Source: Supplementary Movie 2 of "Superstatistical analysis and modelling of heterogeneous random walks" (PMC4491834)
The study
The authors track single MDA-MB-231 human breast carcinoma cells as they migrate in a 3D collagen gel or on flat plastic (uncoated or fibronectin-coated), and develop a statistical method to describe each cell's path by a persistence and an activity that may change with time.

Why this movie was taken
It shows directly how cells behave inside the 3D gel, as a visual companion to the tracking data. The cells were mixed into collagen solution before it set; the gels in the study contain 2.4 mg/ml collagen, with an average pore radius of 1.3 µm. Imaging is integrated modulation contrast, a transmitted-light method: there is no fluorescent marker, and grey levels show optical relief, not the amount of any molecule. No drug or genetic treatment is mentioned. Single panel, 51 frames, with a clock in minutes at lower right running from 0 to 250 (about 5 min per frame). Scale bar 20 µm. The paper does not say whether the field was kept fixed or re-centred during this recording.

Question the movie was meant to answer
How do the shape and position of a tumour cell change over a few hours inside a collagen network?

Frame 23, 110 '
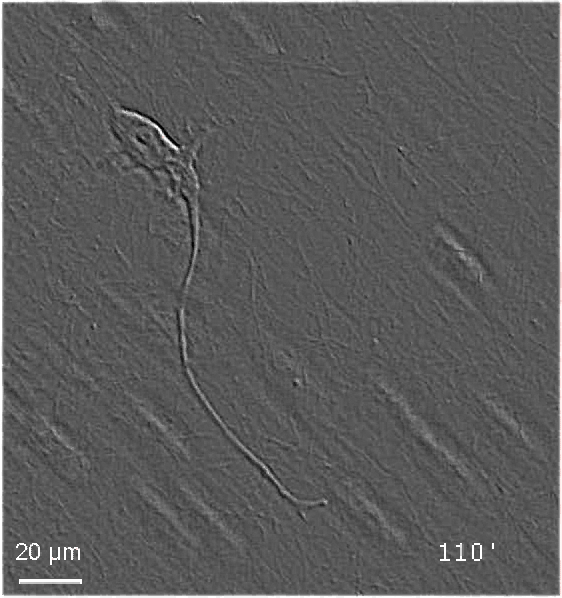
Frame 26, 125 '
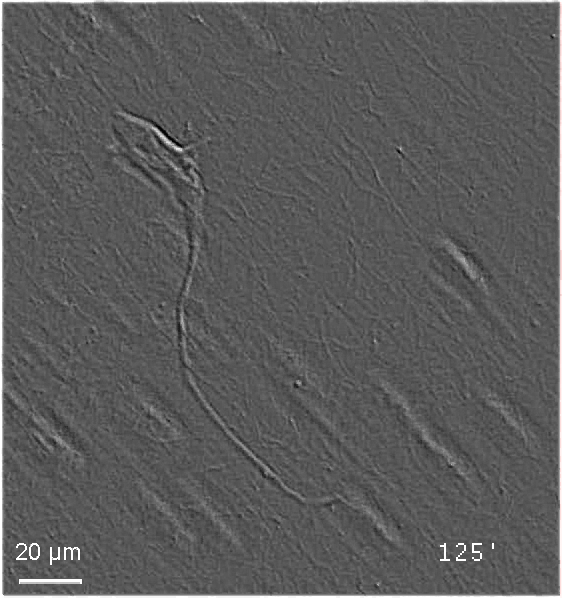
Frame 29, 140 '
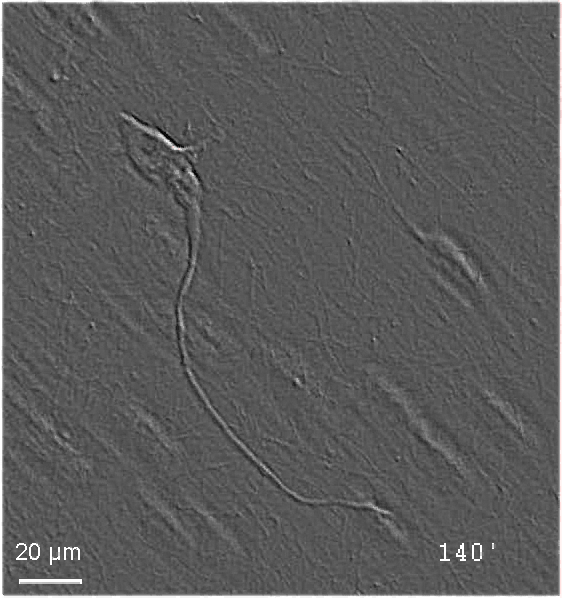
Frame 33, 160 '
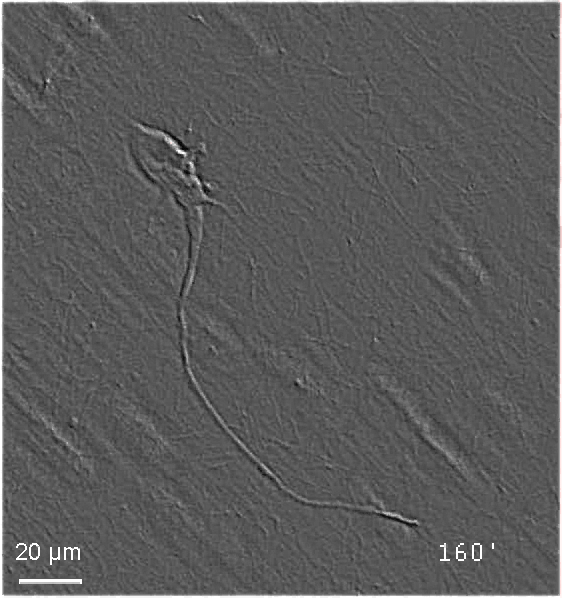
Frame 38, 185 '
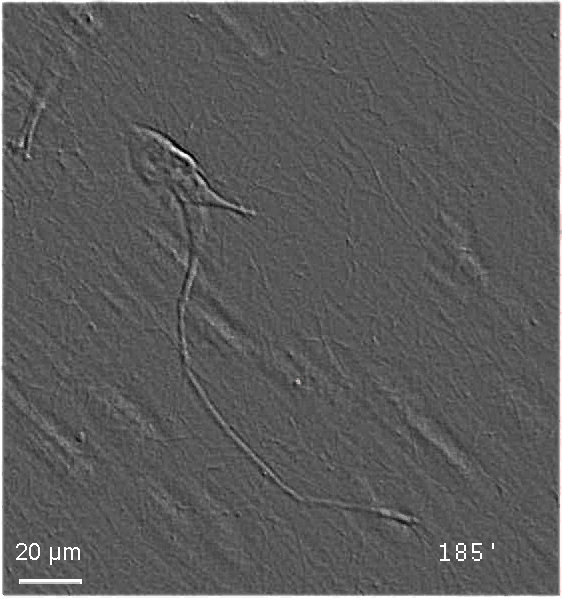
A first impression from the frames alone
The widened process base fills in steps and stops at sharp boundaries fixed in the gel. Seen: the shaft looks pinched at the mid-shaft bend at 110 min. At 220 min a broad column ends abruptly roughly 10 µm before that bend. At 235 min a second, narrower widened segment lies between that stop and the bend, with a sharp edge at each end. At 250 min the wedge-shaped base ends at the bend itself. Inference: cytoplasm advances from one constriction to the next (tight pores, crossing fibres or actin rings) instead of tapering smoothly, so the already explored route may be gated. Caveat: the bend is also where the shaft changes orientation, and modulation contrast depends on orientation, so the 110 min pinch is weaker evidence than the late boundaries.

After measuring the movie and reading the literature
Base of a tumour cell's arm thickens unevenly
In one breast cancer cell in collagen, the base of a long thin arm thickened towards a bend while the cell body moved little, but whether it stopped at fixed points in the gel could not be shown, because a steady, noisy advance fits the measurements about as well.

This report concerns one long process of one breast cancer cell in collagen. The first reader saw its base widen in steps, with sharp ends fixed in the gel, and suggested gates along the explored route.

The tests needed for that claim mostly fail or cannot be run. I compared the widened front with a steady advance plus the measured scatter. A hold as tight as the one seen is expected by chance at three of four width thresholds (P 0.48, 0.82, 0.94) and is marginal at one (0.05); the front also goes backwards in two or three of eight frame steps. The largest width drop lies at the bend in 4 of 8 late frames, but also in 6 of 20 early frames, before the base had widened. Width beyond the bend appears in frames 47 and 50, so the bend does not close the route. The pinch at 110 min is a loss of contrast, not of width. The two segments at 235 min differ by about 0.6 µm. Fibres and membrane in 3D cannot be tested, and the other 3D movie follows its cell.

Some of the observation holds. The field is fixed. The front at the 2.4 µm threshold moves from about 12 to 30 µm along the shaft in frames 43-51, while the body template moves about 3.4 µm. In frames 44 and 45 the width falls by about 2.5 µm within 2 µm, larger than in any of the first 20 frames. In 6 of 8 late frames the step across the bend is larger than any early one. So the base does widen ahead of the body, and one sharp edge exists in two frames.

In those two frames, two pairs of edges run side by side, and the outer one ends freely beside the shaft. The simplest reading is a short lobe lying along the process, which then merges with the broadening base. That is inference. Optical change is the main rival, since the bend has low contrast throughout, and pore or fibre gates remain possible but unsupported.

The paper says the process guides the body and small pores can turn cells back, but shows no widths or stops. The closest result I opened is label-free imaging of fibrosarcoma cells in collagen, where a bleb passes a pore and enlarges until the body follows. What remains new is a long process as the site, in one cell, without a shown mechanism. A membrane label with collagen reflection in 3D, in several cells, would decide.

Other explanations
1. Gel-fixed gates (pores or crossing fibres) holding cytoplasm in steps. About 0.12. For: a sharp edge at about 21 µm in 2 frames; a bend present from frame 1 near which the front ends in frames 48-51 at 2.4 µm; a faint line and a dark bar near the bend in median images. Against: no step test passed clearly (1 of 4 marginal); 6 of 20 early frames also have their largest drop at the bend; widening beyond the bend in frames 47 and 50; no fibre resolved at the first edge. Fibre, pore and protease tests cannot be run here.
2. Mostly optics: focus, depth or local orientation altering the apparent flanks. About 0.25 for the finding, about 0.8 for the 110 min pinch. For: bend contrast low throughout and bend drops in early frames. Against: the frame 44-45 drop exceeds all 20 early frames; angle explains little of contrast along the shaft (r = 0.19), so orientation alone is not established.
3. Actin rings. About 0.05. No label; untested.
4. Codec artefact. About 0.03. The claimed boundaries are close to rows 272 and 304, both multiples of 16, which is a point for it; but blockiness is weak and no blocks repeat, and edges are slanted.

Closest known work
Nearest: PMC6089916 (opened by keyword). Label-free phase imaging of fibrosarcoma cells in 3D collagen: blebs form where matrix constrictions hold the cell, and an amoeboid cell pushes a bleb through a pore, which becomes a pseudopodium and enlarges until the body passes. Same: widening ahead of the body. Different: cell type, one pore. Left as new here: only that the widening runs about 20 µm along an older long process, in one MDA-MB-231 cell.
PMC6158345 (review, opened by keyword): pore size limits passage; speculates on a constriction band ahead of the nucleus; lobopodia. Same idea of a gate, no such recording.
PMC5532600 (review, opened by keyword): neurons swell the proximal leading process before the nucleus moves, and says other migrating cell types lack this structure. Similar shape, no matrix-fixed stops.
PMC10605924 (opened by keyword): 2-4 µm thin protrusions precede the body through basement membrane. Same order, no stepwise widening.
PMC5893312 (opened by keyword): thick mother and thinner daughter protrusions in 3D collagen; makes a side branch plausible.
PMC9098560 (opened by keyword): protrusions and fibre displacement; no stops in passages read.

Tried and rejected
Stepwise advance: not shown by the smooth-advance null. Bend as a stop unique to late frames: rejected, since 6 of 20 early frames have their largest drop there. Bend as a closed gate: rejected by frames 47 and 50. Real pinch at 110 min: rejected on width. My first wording, a 10-15 minute pause, dropped: the front was at 19-21 µm in frames 45-46 at stricter thresholds and in frame 44 only at 2.4 µm or below. Codec blocks: not supported. Orientation as full cause of the contrast dip: not established. Simple width detector replaced by path tracking. Movie 1 as replicate: unsuitable. Segments seen by eye at frames 30 and 41 were not backed by the width trace.

